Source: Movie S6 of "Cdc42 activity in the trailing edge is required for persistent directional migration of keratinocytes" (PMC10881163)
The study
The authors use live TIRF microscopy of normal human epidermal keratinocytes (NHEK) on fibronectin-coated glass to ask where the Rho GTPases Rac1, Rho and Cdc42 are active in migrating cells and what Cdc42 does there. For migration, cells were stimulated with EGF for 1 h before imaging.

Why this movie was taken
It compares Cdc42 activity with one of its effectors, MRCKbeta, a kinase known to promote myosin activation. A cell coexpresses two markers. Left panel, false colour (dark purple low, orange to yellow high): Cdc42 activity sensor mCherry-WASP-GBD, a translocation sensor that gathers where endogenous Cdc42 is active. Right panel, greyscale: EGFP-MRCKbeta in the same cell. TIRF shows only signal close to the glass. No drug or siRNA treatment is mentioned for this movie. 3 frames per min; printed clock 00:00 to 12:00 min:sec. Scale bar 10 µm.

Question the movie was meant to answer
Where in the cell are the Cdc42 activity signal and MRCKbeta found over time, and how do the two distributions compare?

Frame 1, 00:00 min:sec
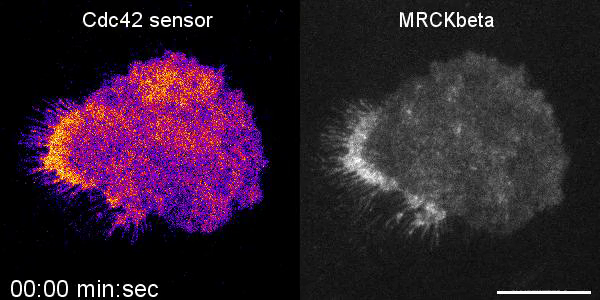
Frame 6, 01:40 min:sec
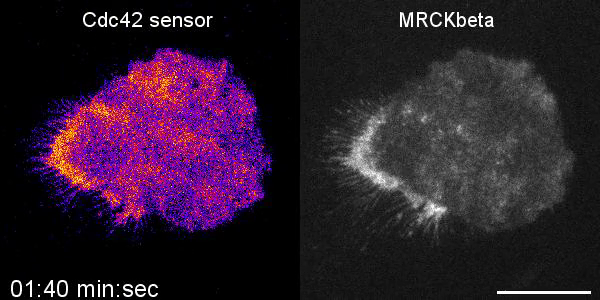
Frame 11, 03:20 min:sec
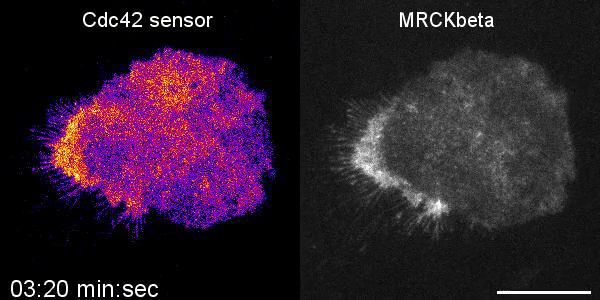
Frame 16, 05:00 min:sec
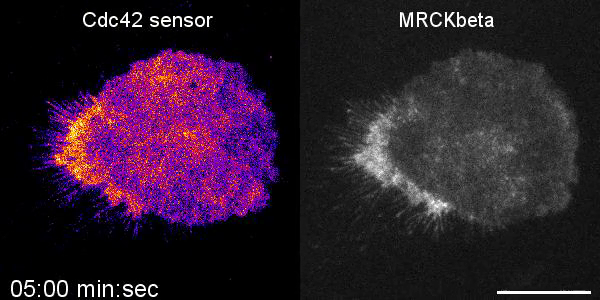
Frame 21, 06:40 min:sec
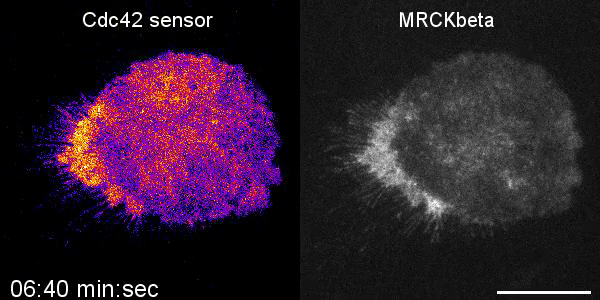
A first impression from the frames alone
Active Cdc42 and MRCKbeta share a lasting zone at the withdrawing rear, not the front. Frames show the WASP-GBD sensor and MRCKbeta enriched together in a crescent on the edge that pulls in and leaves fibres on the glass. The zone moves inward with that edge for 12 minutes, and no comparable joint band forms at the front. Established knowledge usually places Cdc42 in frontal protrusion and links MRCK to myosin activation. Inference: Cdc42 here may support rear contraction through MRCKbeta. Colocalisation cannot show recruitment or function, and TIRF contact could add to both signals.

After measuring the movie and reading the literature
Cdc42 and MRCKbeta gather at the cell rear
In this one crawling skin cell, the Cdc42 activity sensor and the myosin-activating kinase MRCKbeta stay enriched together along the withdrawing rear edge and not at the front, which the source paper already reports as a main result.

The mechanism is untested. Nothing in the movies opened or the text shows that Cdc42 recruits MRCKbeta or that MRCKbeta pulls the rear in: no MRCK inhibition, binding-dead MRCKbeta, MRCKbeta in Cdc42-depleted cells or phospho-myosin was found. What follows is co-distribution, seen jointly in one cell.

A keratinocyte crawling to the right withdraws its left edge about 2.6 um in 12 minutes, leaving fibres, while its right edge gains about 1 um. The Cdc42 activity sensor and MRCKbeta form a shared crescent along the withdrawing edge. Relative to mid-cell, the sensor is 1.32 at the rear and 0.66 at the front; MRCKbeta is 1.67 and 0.69. Rear exceeds front and mid in 37 of 37 frames for both. The channels correlate at 0.79 in the rear band. Intensity is steady and saturation negligible. The observation is confirmed.

It has a limit. The upper lobe has as much edge sensor as the rear (1.01 against 1.06) without MRCKbeta enrichment. The joint zone is rear-only; the sensor is not.

Only this movie carries MRCKbeta. The sensor crescent alone appears in 6 of 6 other untreated or control keratinocytes in five movies, though the bright edge clearly withdraws in only four of them. Mean enrichment is lost in two of two Cdc42-depleted cells, yet one still exceeds mid-cell in 13 of 35 frames. The paper's profile normalised to cytoplasmic EGFP is about 1.6 at the rear, against about 1.2 for the Rho sensor. Contact with the glass may contribute but is unlikely to be the whole cause. MRCKbeta lacks even that control.

The interpretation is partly supported. Cdc42 depletion reduces polarised flow, marked significant for one of two siRNAs, and adds ectopic rear protrusions. Against a simple pull at the rear, myosin-II in the one myosin cell is front-heavy and above mid at the rear in 0 of 40 frames, rising only inside the sensor band. The paper describes myosin joining in more proximal regions.

The paper already contains the finding: title and abstract, 98±3% of cells with rear Cdc42, this very cell as Figure 2D, and the same MRCK proposal. The nearest other paper opened places MRCKbeta with active Cdc42 at the leading edge of kidney cells. What is left is one uncommented lobe in one cell. The first reader independently found the authors' main result; as a new finding it scores low.

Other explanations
1. TIRF contact, membrane folding or thickness at the rear. For: no membrane marker; the Rho sensor's EGFP-normalised profile also rises to about 1.2 at the rear, and the Rho cell shows rear above front in 44 of 60 frames, though rear above mid in 0 of 60. Against: the EGFP-normalised Cdc42 sensor is about 1.6; Cdc42 siRNA lowers it. MRCKbeta has no such control. Contributor 25%, sole cause 5%.
2. Channel bleed-through. For: correlation 0.79 in the rear. Against: sensor-bright lobe without MRCKbeta; the sensor crescent appears in 6 cells without EGFP-MRCKbeta. 3%.
3. MRCKbeta reaches the rear independently of Cdc42, or overexpression shapes it. For: upper-lobe mismatch. Against: nothing decisive; untested. 35%.
4. Display scaling. Ranges 660-1200 and 400-3200 alter contrast but not the order of rear over front. 2%.

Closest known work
PMC10881163 (source, opened): same cell, same finding, same inference. Nothing is left as new except the MRCKbeta-poor, sensor-rich upper lobe, visible in Figure 2D but not commented on.
PMC3940853 (review, opened at passages): MRCKbeta with active CDC42 at the leading edge of kidney cells, MRCK raising retrograde flow; same proteins, opposite end of the cell.
PMC4766498 (opened at passages): Cdc42, Rac1 and RhoA in induced fibroblast edge protrusion and retraction; differs in cell type and in having no stable rear.
PMC11795228 (not opened, abstract opening only): Cdc42 at the front of neutrophil-like cells.

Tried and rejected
Bleaching, focus change and saturation: rejected for S6. Bleed-through: rejected.
Results against the reading: myosin-II in S4 is front-heavy (front 2.34 of mid, rear 0.43; rear above mid in 0 of 40 frames), rising only on the inner side of the rear sensor band; the paper says myosin joins more proximally. N-WASP in S5 is nearly even (rear 1.15, front 1.11). Front sensor is not depleted in the S1 and S4 myosin cells (1.04, 1.10). In the S2 control, rear exceeds mid in 30 of 35 frames.
Method limit: in S5 my right edge fell from 182 to 132 px while the pictures show the front still present, so a fixed threshold lost the fading front; S5 front and mid ratios are unreliable, but the left band is clear by eye.
Supporting by eye: MEF and NIH3T3 in S3 are brightest in frontal regions and A431 is mixed.
S7, S8, S9 not opened (limit of five movies); their figures were viewed.

